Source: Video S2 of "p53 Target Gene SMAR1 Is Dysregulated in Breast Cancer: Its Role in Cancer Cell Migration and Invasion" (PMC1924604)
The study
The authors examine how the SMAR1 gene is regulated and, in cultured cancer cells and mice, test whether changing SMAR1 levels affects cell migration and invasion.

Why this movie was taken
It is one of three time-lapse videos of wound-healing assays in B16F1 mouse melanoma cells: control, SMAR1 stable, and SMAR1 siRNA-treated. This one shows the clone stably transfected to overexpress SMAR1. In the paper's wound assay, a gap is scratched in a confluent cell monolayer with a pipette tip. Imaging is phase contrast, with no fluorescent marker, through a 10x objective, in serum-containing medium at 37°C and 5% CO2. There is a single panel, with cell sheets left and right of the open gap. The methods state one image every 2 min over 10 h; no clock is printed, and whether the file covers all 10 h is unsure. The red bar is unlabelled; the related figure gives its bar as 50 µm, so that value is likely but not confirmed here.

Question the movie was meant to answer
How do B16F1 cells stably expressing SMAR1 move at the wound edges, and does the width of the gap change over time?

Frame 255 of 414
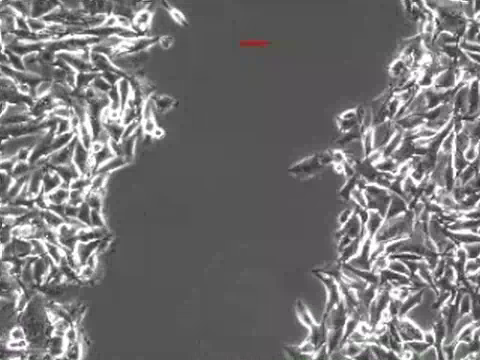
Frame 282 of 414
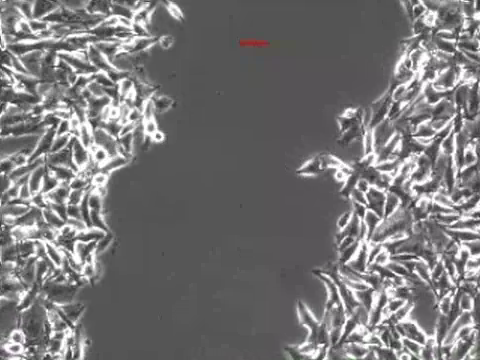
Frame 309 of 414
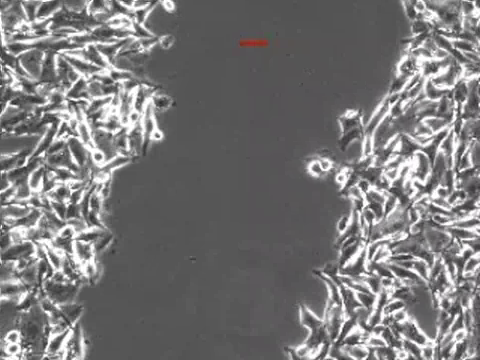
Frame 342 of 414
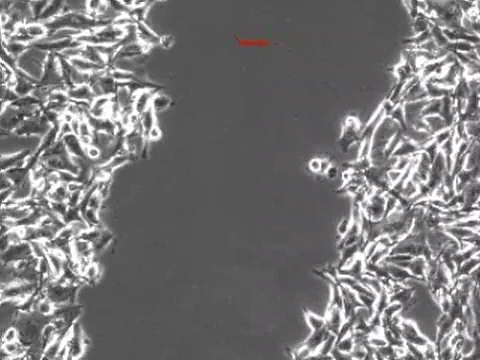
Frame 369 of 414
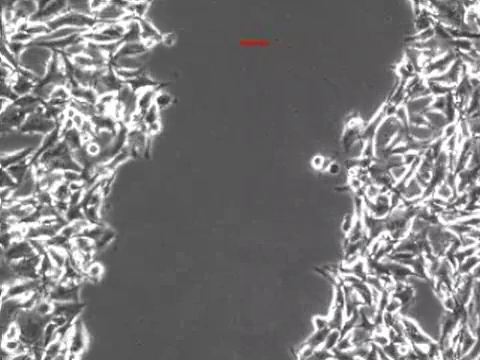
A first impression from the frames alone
Both sheets open smooth-edged, growing holes away from the wound. Seen: cell-free, smooth-edged spaces bordered by thin elongated cells enlarge in both sheets. The lower right one grew about fivefold from frame 255 by the earlier estimate, and the upper left one becomes nearly circular by 414. Established: a cohesive layer can retract from its substrate (tissue dewetting) when contractile tension exceeds adhesion. Inference: these sheets may be retracting as a tense, weakly adherent layer, so poor closure could reflect an adhesion/contractility imbalance rather than an absence of protrusion. Cell loss, medium ageing or a local substrate defect could also do this. Smooth patches of low texture may already be present near the lower right site around frames 142-166, so the hole could have an early seed.

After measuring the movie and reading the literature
Two small holes open in a melanoma sheet
In the one film of melanoma cells overexpressing SMAR1, two cell-sized bare patches opened inside the sheets and grew while the scratch slightly re-widened, but similar gaps open or pre-exist in the two comparison films, so whether the sheet is peeling under tension is untested.

What cannot be tested comes first. Nothing in these films measures adhesion or tension, there is one field per condition, and the one mechanical proxy available, outward motion around the holes, exceeds random sheet points in only 2 of 6 tests, narrowly.

What is seen is modest but real. In the single SMAR1 movie, two bare spaces open behind the wound margins. The lower right one appears where flat spindle cells withdraw around frames 231-258, enlarges about 2.3-2.8-fold, not fivefold, and stays angular. The upper left one is clean by about 306-318, expands until about 342, then mostly rounds up. Each is one to a few cell footprints across. Their late interiors are nearly as smooth as the wound floor, although a very thin cell cannot be excluded.

The wound also narrows from about 218 to 205 pixels and then re-widens to 212. The rebound, 6.7-7.7 pixels, survives three thresholds. The right margin retreats in 12 of 12 bands, while the left advances in 7 of 12. Some retraction of the right sheet is therefore likely.

The comparison films limit how much this means. The control gap also rebounds at the end, by 1.5-8.0 pixels depending on threshold, and spaces behind its leading cells open and grow to comparable area. The control slows as strongly as the SMAR1 clone, yet has no persistent deep hole. The siRNA sheet holds a similar bare patch early and refills it. Location and failure to refill may differ in the SMAR1 clone, but one field each cannot establish that.

My preferred account is local cell withdrawal that neighbours, having slowed, do not refill, with ordinary contractility rounding the rims. This cause is inferred. Retraction of a weakly adherent sheet is the main rival: the paper reports reduced vinculin, fibronectin and integrin alpha5 expression in this clone, but never links it to holes in the passages read.

Both holes are visible in the source's Figure 6E, while the text found mentions only weak movement and an unfilled gap. Active dewetting is established in RAS-transformed epithelium, and spontaneous holes are modelled in monolayers. What remains new is small: an undescribed late retraction with two internal holes in one field. Replicate fields, a membrane label, and traction or adhesion measurements with mild myosin inhibition would decide.

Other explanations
1. Retraction of a tense, weakly adherent layer (dewetting), about 22%. For: rebound robust to threshold, right edge back in 12 of 12 bands, holes grow in the same period, upper left rounds and its outward motion extends to 64 px in the last window; Table 1 lists reduced vinculin, fibronectin and integrin alpha5 transcripts; MYH10 rose with SMAR1 in HEK293 cells. Against: 4 of 6 motion tests inside the null, larger hole angular, smaller hole nearly plateaus, left edge advances in 7 of 12 bands, control also rebounds late and opens marginal spaces. Force and adhesion untested.
2. Local substrate defect or uneven seeding, about 7%. For: a bare patch pre-exists in the siRNA field. Against: both sites were earlier occupied.
3. Cell death or loss, about 6%. For: bright rounded cells nearby early. Against: none seen leaving a hole. No death marker.
4. Very flat cell, or focus/contrast change, about 3%. For: contrast rises late; interior is 4-7 grey levels above gap. Against: substrate-like texture; rims change shape; visible in Figure 6E.

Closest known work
Nearest opened: PMC8514103 (passages). Oncogenic RAS makes confined MCF10A islands retract by active dewetting through lower matrix adhesion and higher tension, blocked by ROCK or myosin inhibition. Same: proposed imbalance. Differs: whole islands on soft gel with forces measured; no SMAR1. Left as new here: only an unreported small retraction with two internal holes in one SMAR1 field, cause unknown.
PMC13469578 (passages): simulated spontaneous holes at low friction that heal or persist, with aligned border cells; high friction suppresses them.
PMC7614076: attempted, not available; MDCK holes on soft but not stiff gels, known here only through the previous paper.
PMC2765988 (passages): SMAR1 smooths B16F1 surfaces and raises MYH10 in HEK293; also says actin and tubulin expression/localization were unaffected, which does not favour a gross cytoskeletal change. No hole passage found.
PMC1924604 (source, passages): holes visible in Fig 6E, undescribed.

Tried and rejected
Fivefold growth from 255: not reproduced (2.3-2.8x). Seed at 142-166: occupied by cells and lost at 222. Total interior flat area: 981 px at frame 1, 171 at 244, 1,624 at 406; confounded by textured flat cells. Re-widening as unique to SMAR1: not supported, control also rebounds, though later and with threshold-dependent size. Flow over 234-294: discarded because of the flash. Late siRNA segmentation: fails. Debris tracking for drift: unstable; width used. Frame interval: 138 distinct images do not match 300 expected for 2 min over 10 h, so no rate per hour is given.

